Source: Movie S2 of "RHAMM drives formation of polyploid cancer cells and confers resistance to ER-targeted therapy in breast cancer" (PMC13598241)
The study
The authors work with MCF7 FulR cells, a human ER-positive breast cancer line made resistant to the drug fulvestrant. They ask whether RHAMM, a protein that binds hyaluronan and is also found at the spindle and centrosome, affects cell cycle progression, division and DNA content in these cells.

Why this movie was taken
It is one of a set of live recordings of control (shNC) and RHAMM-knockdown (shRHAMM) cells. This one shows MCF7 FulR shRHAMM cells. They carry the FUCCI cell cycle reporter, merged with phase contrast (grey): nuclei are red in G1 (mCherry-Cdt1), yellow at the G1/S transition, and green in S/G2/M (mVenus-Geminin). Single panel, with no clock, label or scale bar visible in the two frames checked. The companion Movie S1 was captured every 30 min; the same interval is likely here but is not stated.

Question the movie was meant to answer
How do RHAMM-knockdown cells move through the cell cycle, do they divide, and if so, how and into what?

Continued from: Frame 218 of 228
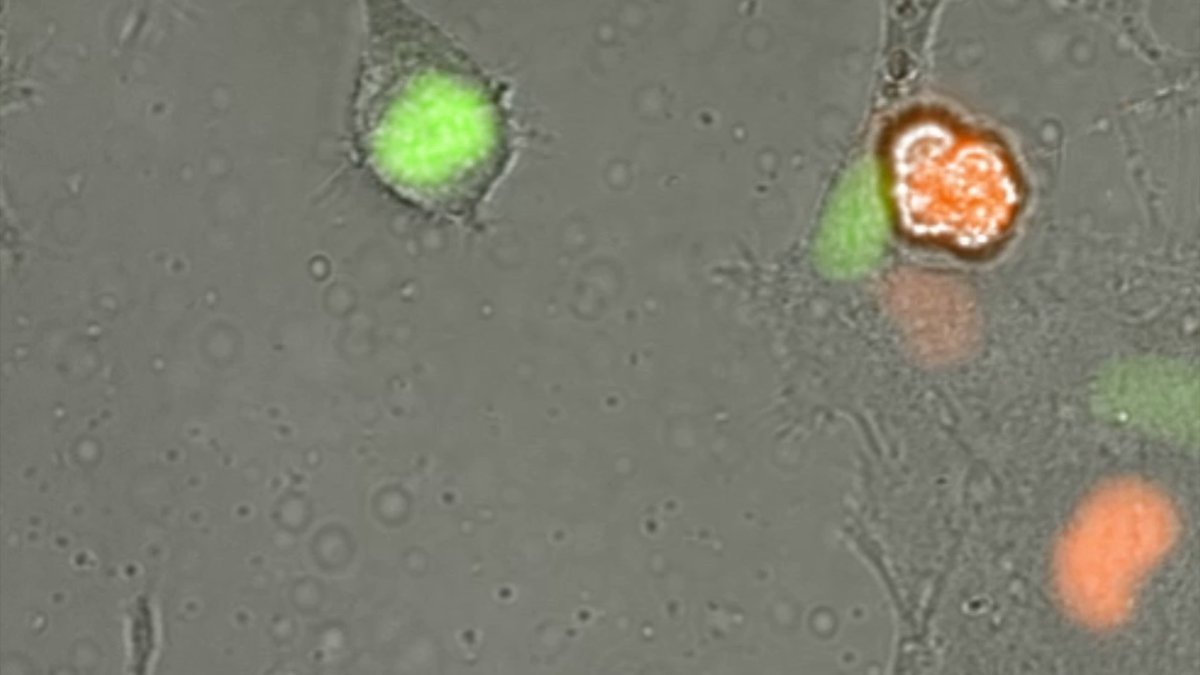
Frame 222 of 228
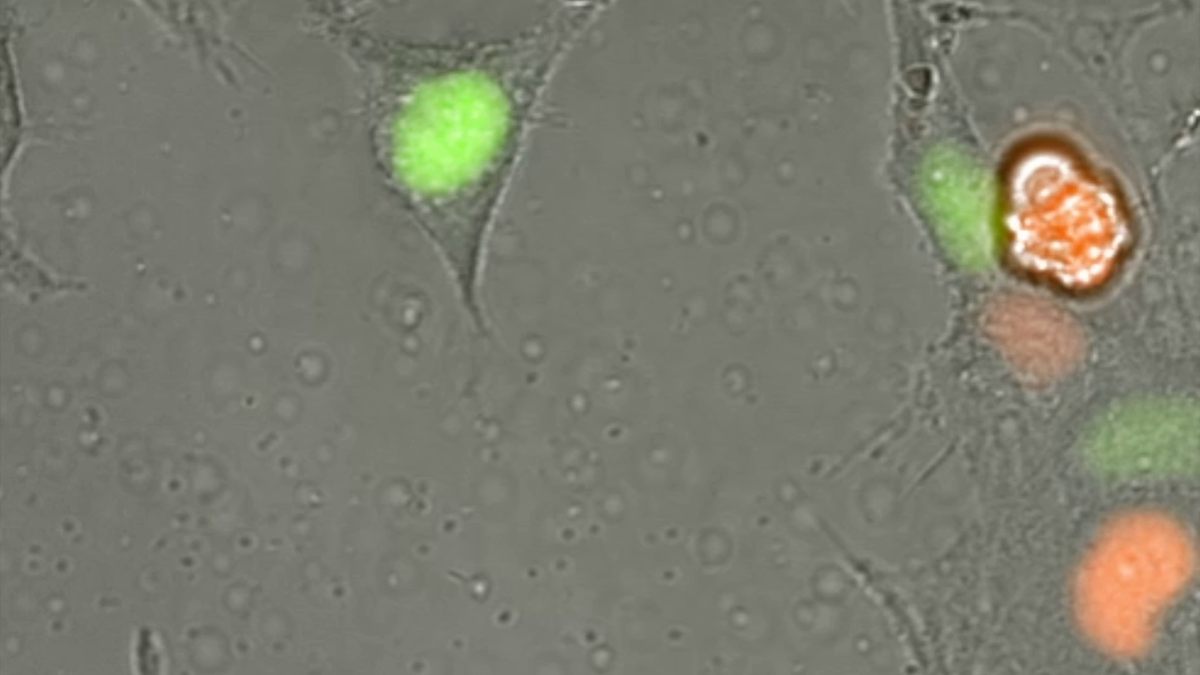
The compact RHAMM-depleted migrating daughter re-spreads instead of rounding for division. It now has two upper processes with a concave margin between them and a tapered tail below, while its oval nucleus keeps Geminin within an intact outline. It therefore remains in S/G2, and its last contraction is better read as part of its motility cycle than as mitotic entry. The concave margin suggests actomyosin tension between adhesions at the processes.

The cells around the dying cell pull back from the open substrate, leaving fine retraction fibres where the spread cytoplasm had been. The Geminin-positive and modestly Cdt1-positive nuclei shift together toward the group's interior, much further than the strongly Cdt1-positive nucleus does, so this is real movement. The dying cell moves with them, probably carried passively by attachment; it stays blebbed and Cdt1-positive, with no clear engulfment.

No nucleus switches phase. The second recent S-phase entrant, now more fully in view, has a smooth oval nucleus with Geminin alone, supporting continued S/G2.

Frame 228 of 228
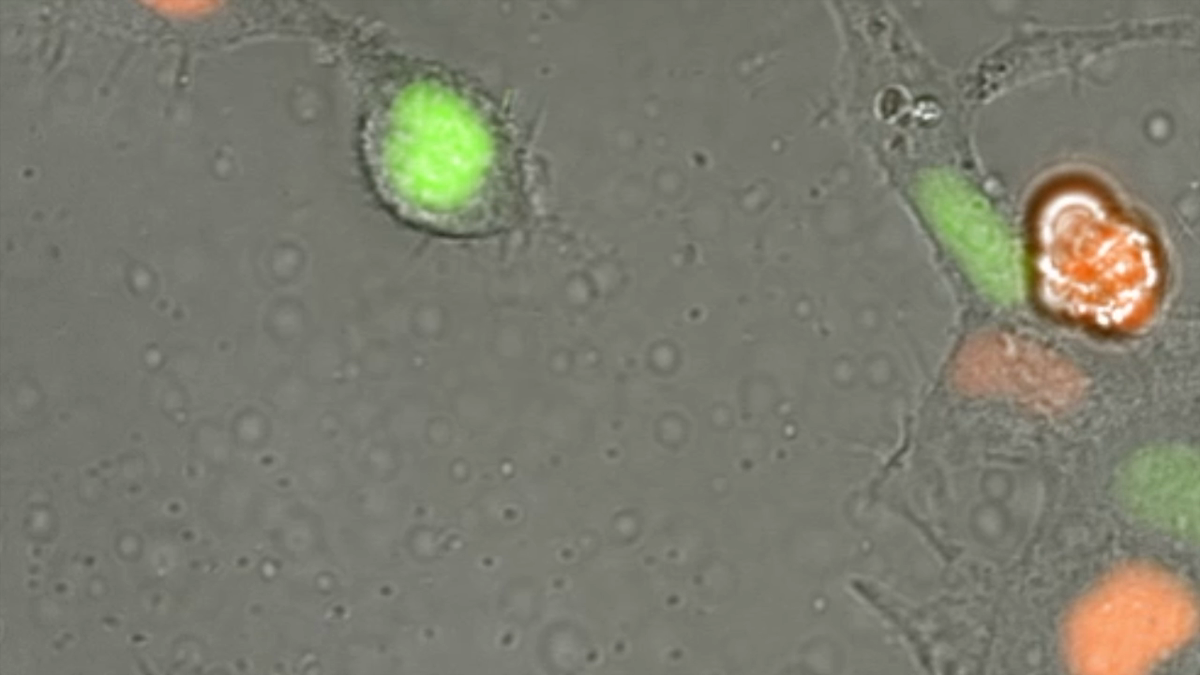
The RHAMM-depleted migrating daughter contracts again, withdrawing its lower tail and pulling its body into a compact oval. One process still reaches the cells above, one of which carries Cdt1. Its darker, raised-looking margin could mean early rounding, but Geminin remains confined to an oval, mottled nucleus, so nuclear envelope breakdown is not evident. It ends the movie in S/G2, its second mitosis unseen.

Beside the dying cell, the Geminin-positive nucleus lengthens along its drawn-out cell, while the modestly Cdt1-positive nucleus widens and becomes indented beneath a concave, tense cell margin. Both keep their phase, which again favours mechanical bending in interphase. The dying cell remains blebbed and uncleared.

Overall, these RHAMM-depleted cells can divide in two, return to G1 and, in the migrating daughter, start another S phase. Geminin loss without division was not clearly established. Subtle missegregation, DNA content and slower cycling cannot be judged without DNA measurement or controls.

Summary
Alternating destruction of the two reporters reveals cell cycle position: Cdt1 accumulates in G1 and is lost at S-phase entry, while Geminin builds in S/G2 and is lost as mitosis ends. RHAMM-depleted cells move through this sequence. One divides by frame 17, a second by frame 47 (partly out of view, but two joined rounded caps are seen), and two more by frames 118 and 137. The daughters that can be followed flatten and regain Cdt1. A further mitotic exit around frames 185-192 is likely, but its division is hidden.

One daughter of the first division migrates through G1, enters S phase around frames 137-150, and remains in S/G2, still gaining Geminin, at frame 228. The older neighbour enters S by about frame 36 and divides near frame 129. Others cross G1/S around frames 84-118, and two probable sisters switch nearly together around frame 207. One Cdt1-positive cell deteriorates from about frame 185 and then blebs. The 228 frames hold 62 distinct images; at 30 min each, as stated for companion Movie S1, which repeats images similarly, the movie spans about 30 h. The migrating daughter's G1 then lasts about 18 h, the sisters' about 13 h, and the older neighbour's S/G2/M about 12-13 h.

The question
Partly answered. These RHAMM-knockdown cells can cycle and divide. Frames 1-17, 96-118 and 118-137 show rounding, Geminin loss and two similarly sized daughters; by frames 137 and 167, the two later divisions have each given two separate G1 nuclei. Frames 137-167 show that a daughter can begin another S phase. I found no clear Geminin loss without division, but several cells left view, so it is not excluded.

In control Movie S1, by contrast, large cells with lobed nuclei cleave into three or more bodies, and one multilobed, rosette-like nucleus then forms; nothing like this is seen here. Both movies are selected examples, so they cannot give frequencies. This movie does not show whether RHAMM loss slows the cycle, alters segregation or changes ploidy: it has few cells, no DNA measurement and an assumed interval. No complete second cycle, from birth to division, was confirmed.

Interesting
1. A G1 nucleus carries a Cdt1-positive lobe (frames 54-137), and both lose Cdt1 together. The first division's upper daughter is also budded (frames 36-54), then smooths. In control Movie S3, a daughter of a bipolar division instead becomes more lobed, ending as a rosette. RHAMM loss might limit such progression, but chance is as likely with so few cells. I am confident of the shapes, not of their origin. Label histone, lamin and centromeres through the preceding mitosis, with shNC and rescued cells.

2. Interphase nuclei bend and recover as cell contacts change: one becomes crescent-shaped beside a rounded cell and then relaxes (frames 192-197). Neighbours and contractility probably deform them, so nuclear shape alone is a poor sign of faulty mitosis. Confidence is moderate; test with 3D lamin imaging, myosin inhibition and laser cutting of contacts.

3. The dying cell keeps bright Cdt1 and stays among its neighbours, uncleared, until frame 228. It may have died in G1, with slow clearance; stalled reporter turnover could mislead. Death is likely, its mechanism uncertain. Add caspase and membrane-integrity reporters, and compare death by phase with controls.

